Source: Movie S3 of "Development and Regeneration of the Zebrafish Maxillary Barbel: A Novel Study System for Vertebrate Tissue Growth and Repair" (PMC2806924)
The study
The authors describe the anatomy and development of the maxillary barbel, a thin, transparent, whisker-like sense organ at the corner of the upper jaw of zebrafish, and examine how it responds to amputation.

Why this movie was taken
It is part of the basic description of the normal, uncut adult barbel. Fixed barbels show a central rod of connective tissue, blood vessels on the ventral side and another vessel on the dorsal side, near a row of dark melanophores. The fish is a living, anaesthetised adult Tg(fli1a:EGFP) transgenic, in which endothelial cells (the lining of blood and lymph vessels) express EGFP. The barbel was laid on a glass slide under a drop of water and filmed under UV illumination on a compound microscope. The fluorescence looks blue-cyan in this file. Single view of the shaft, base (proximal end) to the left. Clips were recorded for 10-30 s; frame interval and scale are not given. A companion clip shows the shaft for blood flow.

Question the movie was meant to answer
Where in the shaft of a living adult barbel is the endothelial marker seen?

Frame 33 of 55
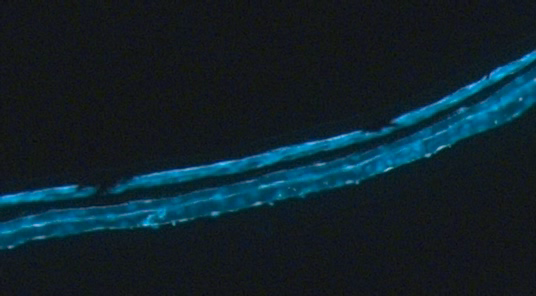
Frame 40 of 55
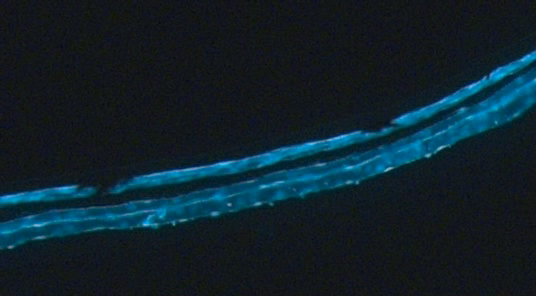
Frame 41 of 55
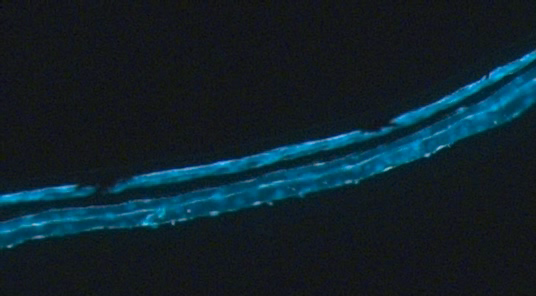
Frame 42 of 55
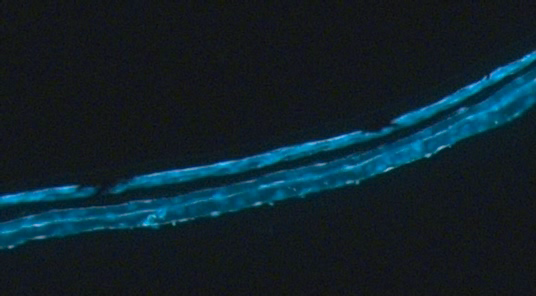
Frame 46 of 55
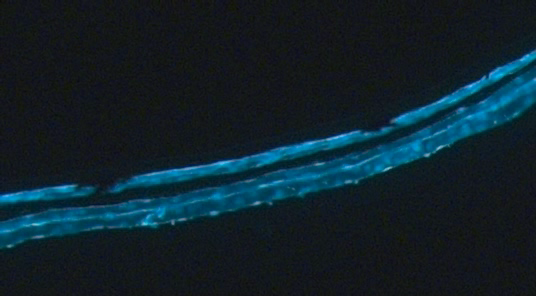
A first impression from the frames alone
Rare, compact, very bright cells travel in the presumed vein of an endothelial reporter fish. Seen: one compact point enters distally at frame 33, is plain by eye at frames 38-41, lies over the knot at 42 and leaves at the base after 45. A second runs from about frame 47 to 55. Both stand out from the fainter travelling points and look nearer white than the endothelium, though saturation could cause that. Known: fli1a reporters mainly mark endothelium, and most blood cells should be dark. Inference: these could be detached endothelial cells, a blood or immune subset with fli1a activity, or autofluorescent granulocytes or phagocytes. The background mentions no labelled circulating cells.

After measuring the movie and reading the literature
Glowing cells carried in a whisker's vein
In one fish engineered so that vessel-lining cells glow, one bright point and about nine dimmer ones travel along the whisker's returning blood vessel; they may well be clotting cells (thrombocytes), which are already known to glow in this kind of fish, but their identity was not tested.

The identity of the moving cells could not be tested: no non-transgenic sibling, second label or spectrum exists. What follows separates what is seen from what is inferred.

This clip shows which vessels of a living adult barbel carry the endothelial marker. Inside one vessel something moves. A compact bright point enters the outer ventral channel distally at frame 33, crosses the knot at 42 and reaches the base at 45. It is found in 13 of 13 consecutive frames, advancing 32-62 px per frame, while drift is under 1.5 px until frame 52. Its median excess is 46 over a lane noise of about 1.5. This is a real, cell-like object carried base-ward, the direction expected of the returning arm of the capillary loop.

The second 'very bright' cell is weaker: excess 18-29 over frames 47-52, and its link to bright points at frames 54-55 is inferred across a stage jump. So 1 of 10 base-ward tracks is clearly bright. Those 10 compare with none in reverse and 0-1 in shuffled frames, though the faintest tracks are insecure. In the tip movie there are six dim base-ward tracks against 0-2 shuffled, and no bright cell. In the inner lane the direction control failed, so nothing is claimed.

The white look is uninformative. Colour is stored too coarsely for a 3-px cell. A modest shift toward neutral in 10 of 13 frames neither proves nor excludes another emission.

What are they? The first reader listed detached endothelium, a blood or immune subset, or autofluorescent cells. A blood subset has a published precedent: in fli1-GFP fish circulating thrombocytes are green, with dim young and bright mature classes; the primary paper could not be opened. I put thrombocytes at about 60%. With one bright cell the movie does not show two classes, and focus or background also changes brightness. Other leukocytes and autofluorescent cells stay open at about 16% each. Detached endothelium is less likely, since the cell is already in flow at the field edge.

The source paper does not describe moving fluorescent cells in the passages read or in Figures 2, 4 and 10. Only their visibility in the barbel is unreported; circulating green cells in this kind of reporter are known. The practical lesson is modest: a moving green point in a fli1a reporter is not by itself endothelium. Non-transgenic siblings and a cross to a red thrombocyte reporter would settle it.

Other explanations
(1) Other fli1a-active leukocyte or progenitor, about 16%: 1 of 10 tracks is bright, and compact shape fits any round blood cell. Evidence for reporter activity in leukocytes is a memory lead my searches did not confirm. Untested.
(2) Autofluorescent granulocyte or phagocyte, about 16%: UV excitation allows it; the modest Cr shift toward neutral in 10 of 13 frames would fit, though coarse chroma could produce it. No non-transgenic control. Untested.
(3) Detached endothelial cell, about 6%: would be GFP-bright, and being the only bright one among 10 fits a rare event; but it is already in flow at the field edge and no shedding is seen.
(4) Artefact, about 2%: for cell 1, 13 of 13 consecutive in-lane positions speak against it; for the traffic, 10 vs 0-1 shuffled tracks. The faintest single tracks are less secure.

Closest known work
PMC3388482 (opened), nearest: review; in the fli1-GFP vessel line circulating thrombocytes are GFP-labelled, in a dimmer DiI+ and a brighter DiI- class, and fli1 promoter activity rises with maturation in adults. Same: fli1-driven GFP, circulating cells, bright and dim. Differs: identified thrombocytes; not the barbel.
PMC8942222 (opened): restates the two classes and sorts blood of adult TG(fli1:EGFP) fish. Differs: sorted cells, RNA-seq.
PMC4628740 (opened): FLI1 as a thrombocytic and conserved thrombopoiesis factor.
PMC2829368 (primary report, Jagadeeswaran 2010; could not be opened).
Left as new: only that such moving points can be seen in a living adult barbel, in 2 clips of this paper.

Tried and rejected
Colour as a clue: set aside, chroma too coarse, although Cr shifts modestly toward neutral in 10 of 13 frames. Two equally bright cells: rejected, cell 2 is 18-29 vs a median of 46. Absolute size and speed: no scale or frame interval. Inner-lane bright cell: one clear frame, and the reverse control gave 10 tracks vs 16. Frames 53-55: registration residual 2.7-6.3 vs typical 1.6. S1 overlay: the lanes match the moving ventral tissue, but S1 was filmed at another moment, so no cell can be matched. S4: no bright cell, maximum lane excess about 24, partly stationary flicker; 42 frames make this a weak absence, and 1 tip-ward track is at null level.

